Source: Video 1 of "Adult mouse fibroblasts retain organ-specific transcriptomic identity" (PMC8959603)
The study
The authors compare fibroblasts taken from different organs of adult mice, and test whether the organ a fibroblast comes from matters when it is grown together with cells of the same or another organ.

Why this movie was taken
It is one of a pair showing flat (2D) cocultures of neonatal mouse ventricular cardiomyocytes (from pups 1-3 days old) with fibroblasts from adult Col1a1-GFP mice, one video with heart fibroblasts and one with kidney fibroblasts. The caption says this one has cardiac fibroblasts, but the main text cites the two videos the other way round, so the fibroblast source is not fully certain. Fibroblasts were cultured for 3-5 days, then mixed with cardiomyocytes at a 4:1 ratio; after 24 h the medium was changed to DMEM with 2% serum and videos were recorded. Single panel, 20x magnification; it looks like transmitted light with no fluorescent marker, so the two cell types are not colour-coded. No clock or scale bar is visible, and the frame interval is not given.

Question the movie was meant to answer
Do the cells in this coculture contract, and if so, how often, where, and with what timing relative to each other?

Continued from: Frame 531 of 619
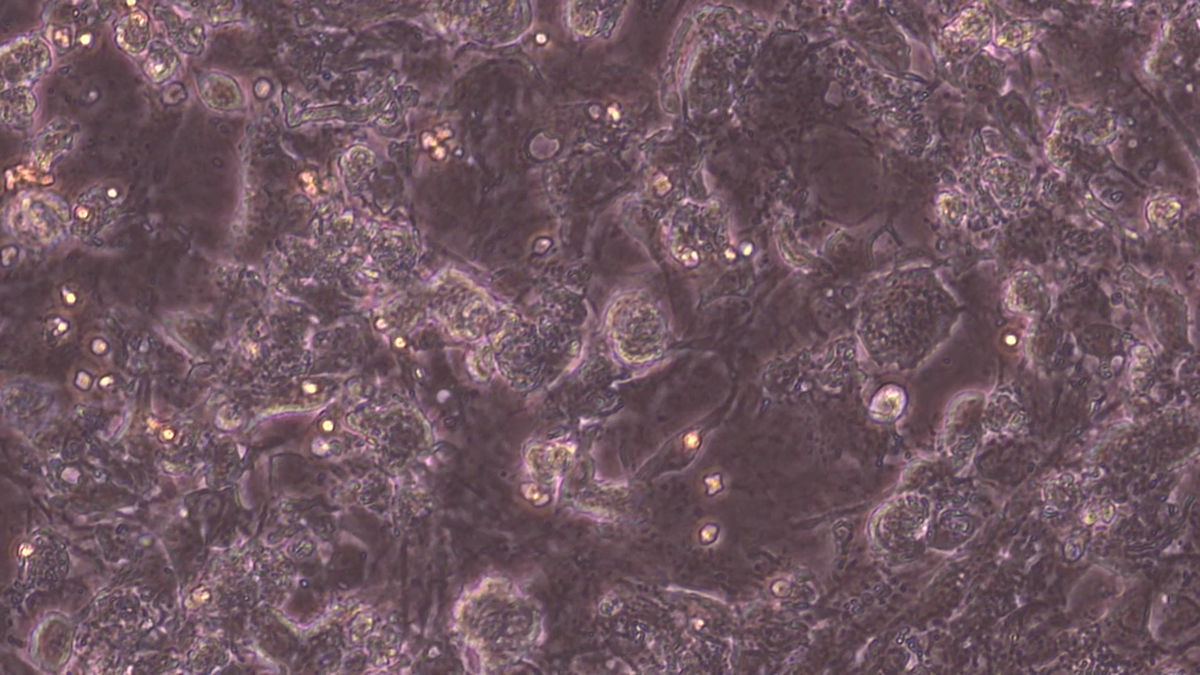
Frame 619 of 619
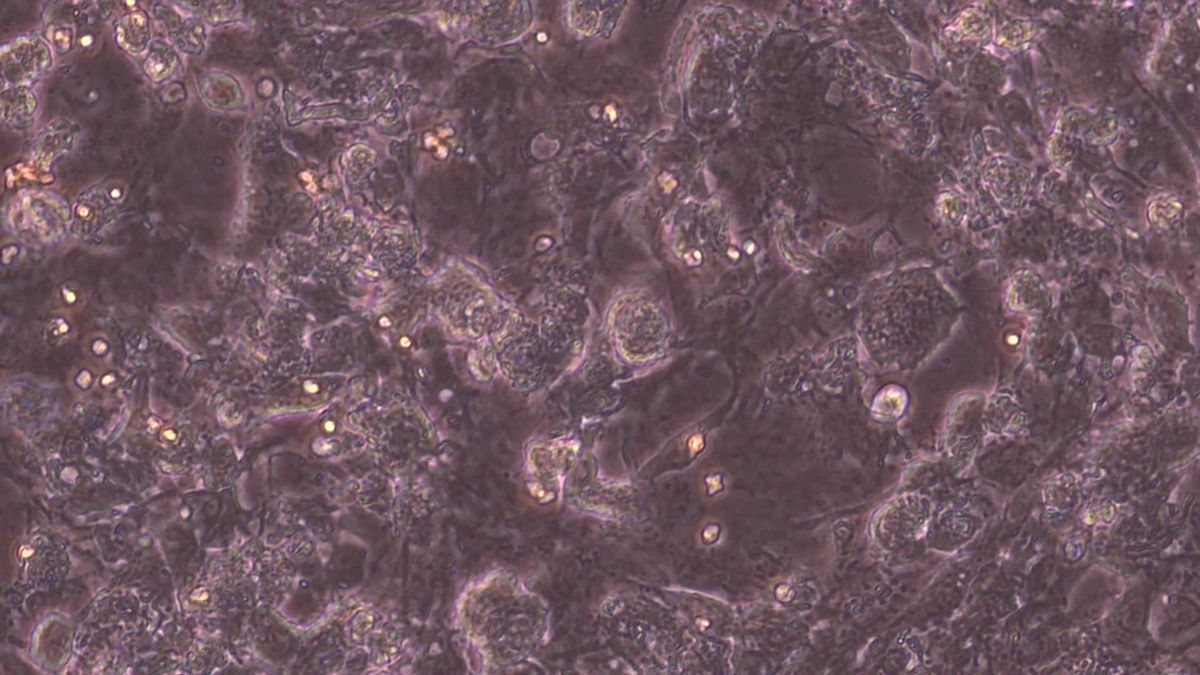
The recording ends as the probable cardiomyocytes relax from one last beat. The main patch contracts at about frame 613, the cluster above the central rounded cell follows about two frames later, and by frame 619 both have almost returned to rest. The texture change in the final frames is therefore mostly the upper cluster letting go, as calcium is cleared and sarcomeres lengthen, rather than the start of a new twitch.

Since frame 531 the patch has beaten five times, with a long pause of about 24 frames between frames 557 and 581. The upper cluster also twitched five times and paused with it, which suggests the two are coupled, though one may not always lead. The clump beyond the flat sheet, by contrast, fired only once, near frame 589, after about 72 frames of silence, and it did not join the last patch beat. Its link to the others is evidently unreliable.

The layer otherwise matches frame 531. The same clusters and flat, probable fibroblasts keep their contacts, and only loose particles have drifted, so the coculture beats without visible migration, detachment or lasting contracture.

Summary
Immature cardiomyocytes fire spontaneously, and in other cultures gap junctions pass each action potential onward; calcium then shortens sarcomeres, and adhesions pull on neighbours. This culture visibly works that way. A large patch of probable cardiomyocytes around the central rounded cell contracts 42 times after the one in progress at the start. Cells on both sides move inward by a few percent of a cell's width, then recoil to the same outlines. Frames 1, 15, 113, 333, 425 and 531 catch this patch shortened or nearly so; frames 11 and 619 catch it at or close to rest.

The cluster above the rounded cell contracts separately (shortened at frames 7 and 425). It answers few patch beats before about frame 220 and most of them afterwards, when cells beyond the large granular cell also join. The flat, probable fibroblasts are carried passively and keep their contacts; loose particles drift slowly.

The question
Yes, cells contract, across most of the field. The main patch beats about every 14 frames (mean 13.9 before frame 220, 15.0 and less regular after). Its members move together within the time resolution, so no leading cell is resolved. The upper cluster twitches 29 times, about every 30 frames early and 19 later; the clump beyond the flat sheet 23 times, irregularly, with pauses of 40 and 72 frames near the end. After frame 220 both usually start within about 3 to 4 frames after the patch, more consistently than unrelated rhythms would. Synchrony is thus tight within the patch, delayed and intermittent between groups. Without a frame interval, no rate per minute follows.

The companion movie with the other fibroblast source shows only weak, local motion and no comparable sheet-wide beating. With one field each and an uncertain fibroblast source, this is not a test of organ effects.

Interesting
1. The upper cluster may follow the patch across a poorly conducting border: it lags by a few frames and drops beats, often early and rarely later. Confidence is moderate, because pacemakers drifting into step, or the patch's pull acting as a trigger, could look similar. In other work, fibroblasts bridging myocytes slow conduction and synchrony can be lost and regained [PMC3123623]. Fast voltage or calcium imaging with connexin-43 staining would test it; blocking contraction with blebbistatin would remove the mechanical trigger.

2. Rhythm becomes less even after frame 220, with an early, weak patch beat near frame 519 and a pause of about 24 frames after 557. Adult cardiac fibroblasts made stem-cell-derived myocytes beat irregularly in other work [PMC4736407], but this movie cannot show that fibroblasts are the cause. Longer recordings at several fibroblast ratios would test it.

3. The large granular cell across the flat sheet never visibly shortens, although groups on either side of it beat. It could be a quiescent or injured myocyte, an uncoupled one, or not a myocyte. I am fairly sure it is still, but unsure of its identity. Troponin staining, the Col1a1-GFP signal and local pacing would separate these options.

